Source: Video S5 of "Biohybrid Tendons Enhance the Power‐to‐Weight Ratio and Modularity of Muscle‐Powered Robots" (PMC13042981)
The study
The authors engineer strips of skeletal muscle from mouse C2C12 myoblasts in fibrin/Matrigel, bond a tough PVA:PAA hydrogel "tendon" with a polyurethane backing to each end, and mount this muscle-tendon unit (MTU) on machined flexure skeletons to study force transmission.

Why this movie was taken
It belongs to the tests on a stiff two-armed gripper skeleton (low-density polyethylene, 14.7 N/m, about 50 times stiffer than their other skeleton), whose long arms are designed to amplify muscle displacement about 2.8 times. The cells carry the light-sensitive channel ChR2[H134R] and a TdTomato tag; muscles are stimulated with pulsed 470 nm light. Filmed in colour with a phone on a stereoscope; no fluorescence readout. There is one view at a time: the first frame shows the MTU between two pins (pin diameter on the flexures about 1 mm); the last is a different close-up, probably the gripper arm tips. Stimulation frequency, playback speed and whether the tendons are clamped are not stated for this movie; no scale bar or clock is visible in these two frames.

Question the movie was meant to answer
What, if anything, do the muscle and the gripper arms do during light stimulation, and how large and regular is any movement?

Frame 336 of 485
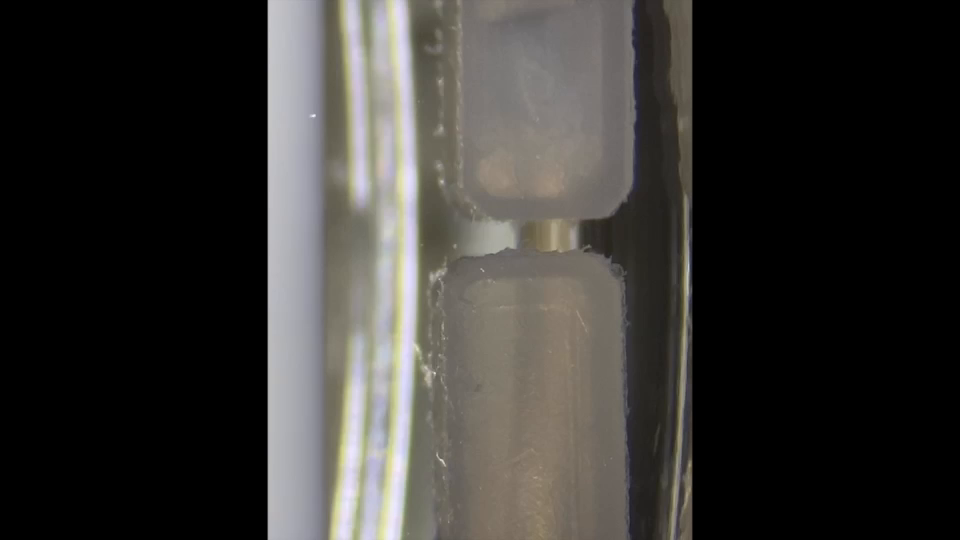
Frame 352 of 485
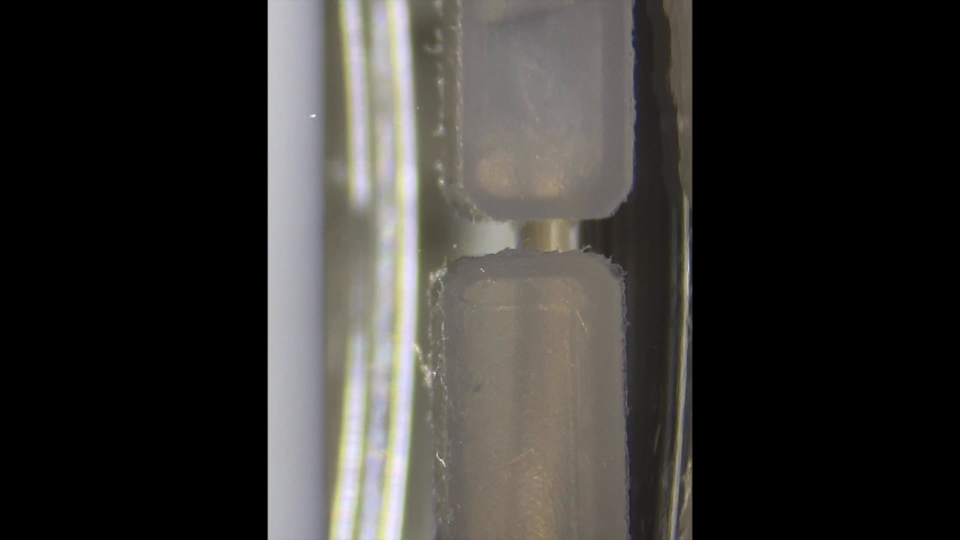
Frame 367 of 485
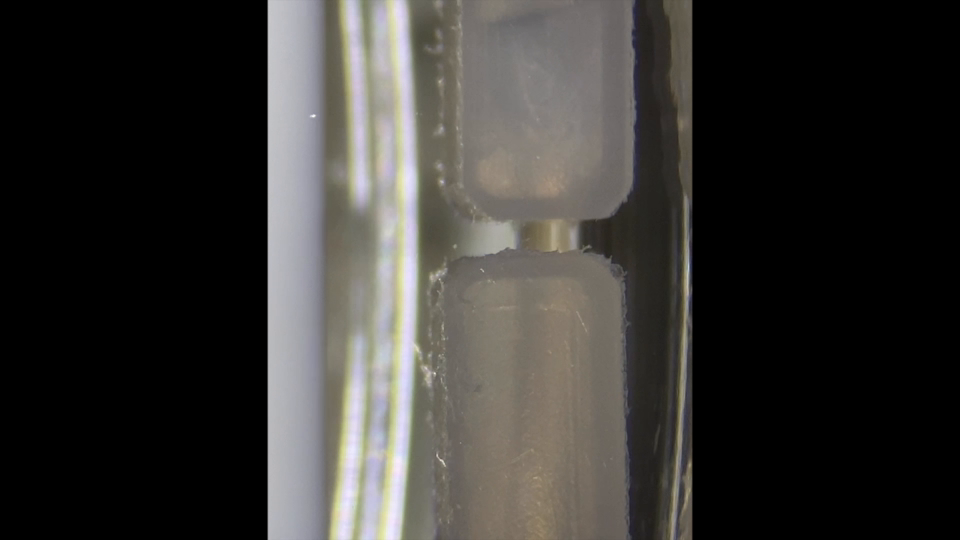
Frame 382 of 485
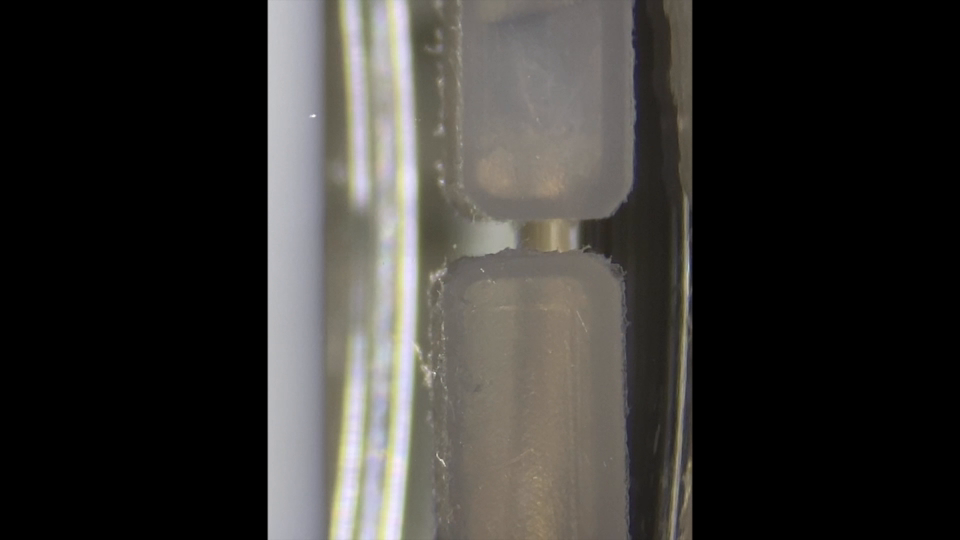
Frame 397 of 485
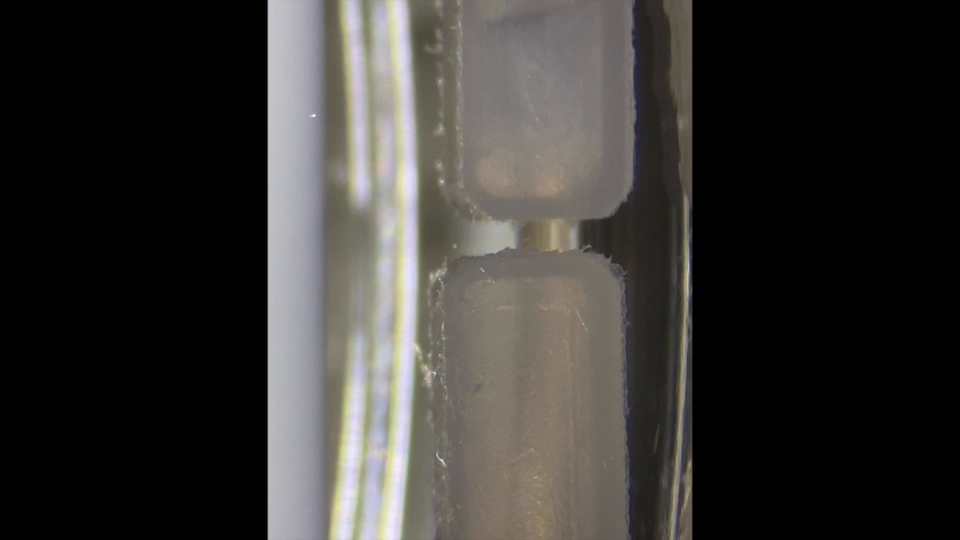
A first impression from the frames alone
A two-armed gripper works with only one arm. The notes' tracking shows the lower arm approaching the upper one after each of ten flashes, while the upper arm and a speck beside the gap stay still within measuring error. The stroke is too small to see in the contact sheets. A muscle pulls equally on its two attachments, so a symmetric flexure should move both arms. In the muscle view the lower pin is also still and only the upper pin may shift (2 µm at most), so the asymmetry may already exist at the attachments. Inference: one side is anchored or rubbing, or it is much stiffer. If this was unintended, force calculated for a symmetric gripper would be wrong.

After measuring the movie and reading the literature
Gripper's still arm is bolted down by design
Only one of the gripper's two arms moves when the muscle twitches because the paper's own drawing shows the other arm screwed to the base, so the stillness is intended and agrees with the paper's force model, which has one moving end.

The first reader noticed that, in the gripper close-up, only the lower arm moves when the muscle is stimulated, and suspected an unplanned anchor or friction that would spoil the force estimate. The observation holds up; the suspicion does not.

The lower arm moves towards the upper one after 10 of 10 flashes, by about 1.2 pixels, equally in red and green, and relaxes over about eight frames. Edge, texture and scratches agree. The upper arm does not follow. The one measurement against complete stillness is a shift of 0.03 pixels in green just after the light (7 of 10 flashes). It is absent in red (5 of 10) and absent two frames later, while the lower arm is still displaced, so I read it as an illumination error. The method is not blind: added synthetic motion of 5% of the lower stroke was recovered. By eye, the gap narrows from below. At a rough 7 micrometres per pixel, inferred from the arm width in the paper's photograph, the stroke is 8-9 micrometres, within the range in Fig. 5H.

In the muscle view, the upper pin shifts towards the muscle after 6 of 6 flashes by about 0.09 pixel; the lower pin and screw heads average zero. In Video S1, on the soft skeleton, one pin moves inward after 11 of 11 flashes and the other shows no consistent shift. This is one gripper clip, so the count says nothing about other grippers.

The reason is in the source paper's drawings. The upper arm is part of a block fixed by two screws; the lower arm hangs from thin flexure beams and carries one muscle pin. The other pin sits on a stage positioned by a cam. The finite-element picture in Fig. 5D shows the upper arm undeformed and the deflection on the lower tip. The model in Fig. 2C and Fig. S3 has one grounded and one moving end, and Methods say 'the gripper arm', singular, was tracked. The muscle pulls equally on both ends, but equal force does not require equal motion.

The reader's own refutation criterion, 'a design in which one arm is deliberately fixed', is met. The force model already assumes one moving end, so the asymmetry does not undermine it. 'Two-armed gripper' invites the symmetric reading, and the text never states the fixed arm in words. Untested: arm stiffness and friction, and whether the quoted 2.8-fold amplification is accurate. The finding is real, intended and already in print.

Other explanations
1) Unintended rubbing or sticking of the upper arm: about 1%. Not directly testable in the movie, but the design predicts no motion anyway.
2) Both arms free, one much stiffer: about 1%. Contradicted by screw holes and FEA.
3) Tracking artefact of the flash: under 1%. Lower-arm shift lasts about 8 frames beyond the blue light, is equal in red and green, and is absent in upper arm and speck.
4) Camera motion or refraction: under 1%. Speck and upper arm would move too.

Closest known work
PMC13042981 (source, opened): same device; Fig. 5D already shows one fixed and one moving arm. Nothing is left as new beyond a per-flash measurement of it. PMC12266124 (opened, selected passages): bioprinted muscle-tendon actuator whose force test hooks one end to a transducer lever and the other to a static point; same one-end-as-reference principle, but no flexure gripper in the passages read. PMC7127912 (search listing only, not opened): another skeletal-muscle biohybrid robot.

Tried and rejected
Equal and opposite upper-arm stroke: excluded by injection. Whole-view motion: excluded by speck. Small upper-arm shift: tested in a second channel and a later window, not reproduced. Shifts during blue frames in the muscle view: several windows fail, so only light-off frames used. One run gave no output, redone. Pin-to-tip ratio against the stated 2.8-fold amplification: the raw numbers (0.09 px against 1.2 px, or about 0.1 against 1.2 with unequal scales) do not match it simply, but the pin peak falls under blue light, it moves sideways too, and the two views may be different recordings; no conclusion.

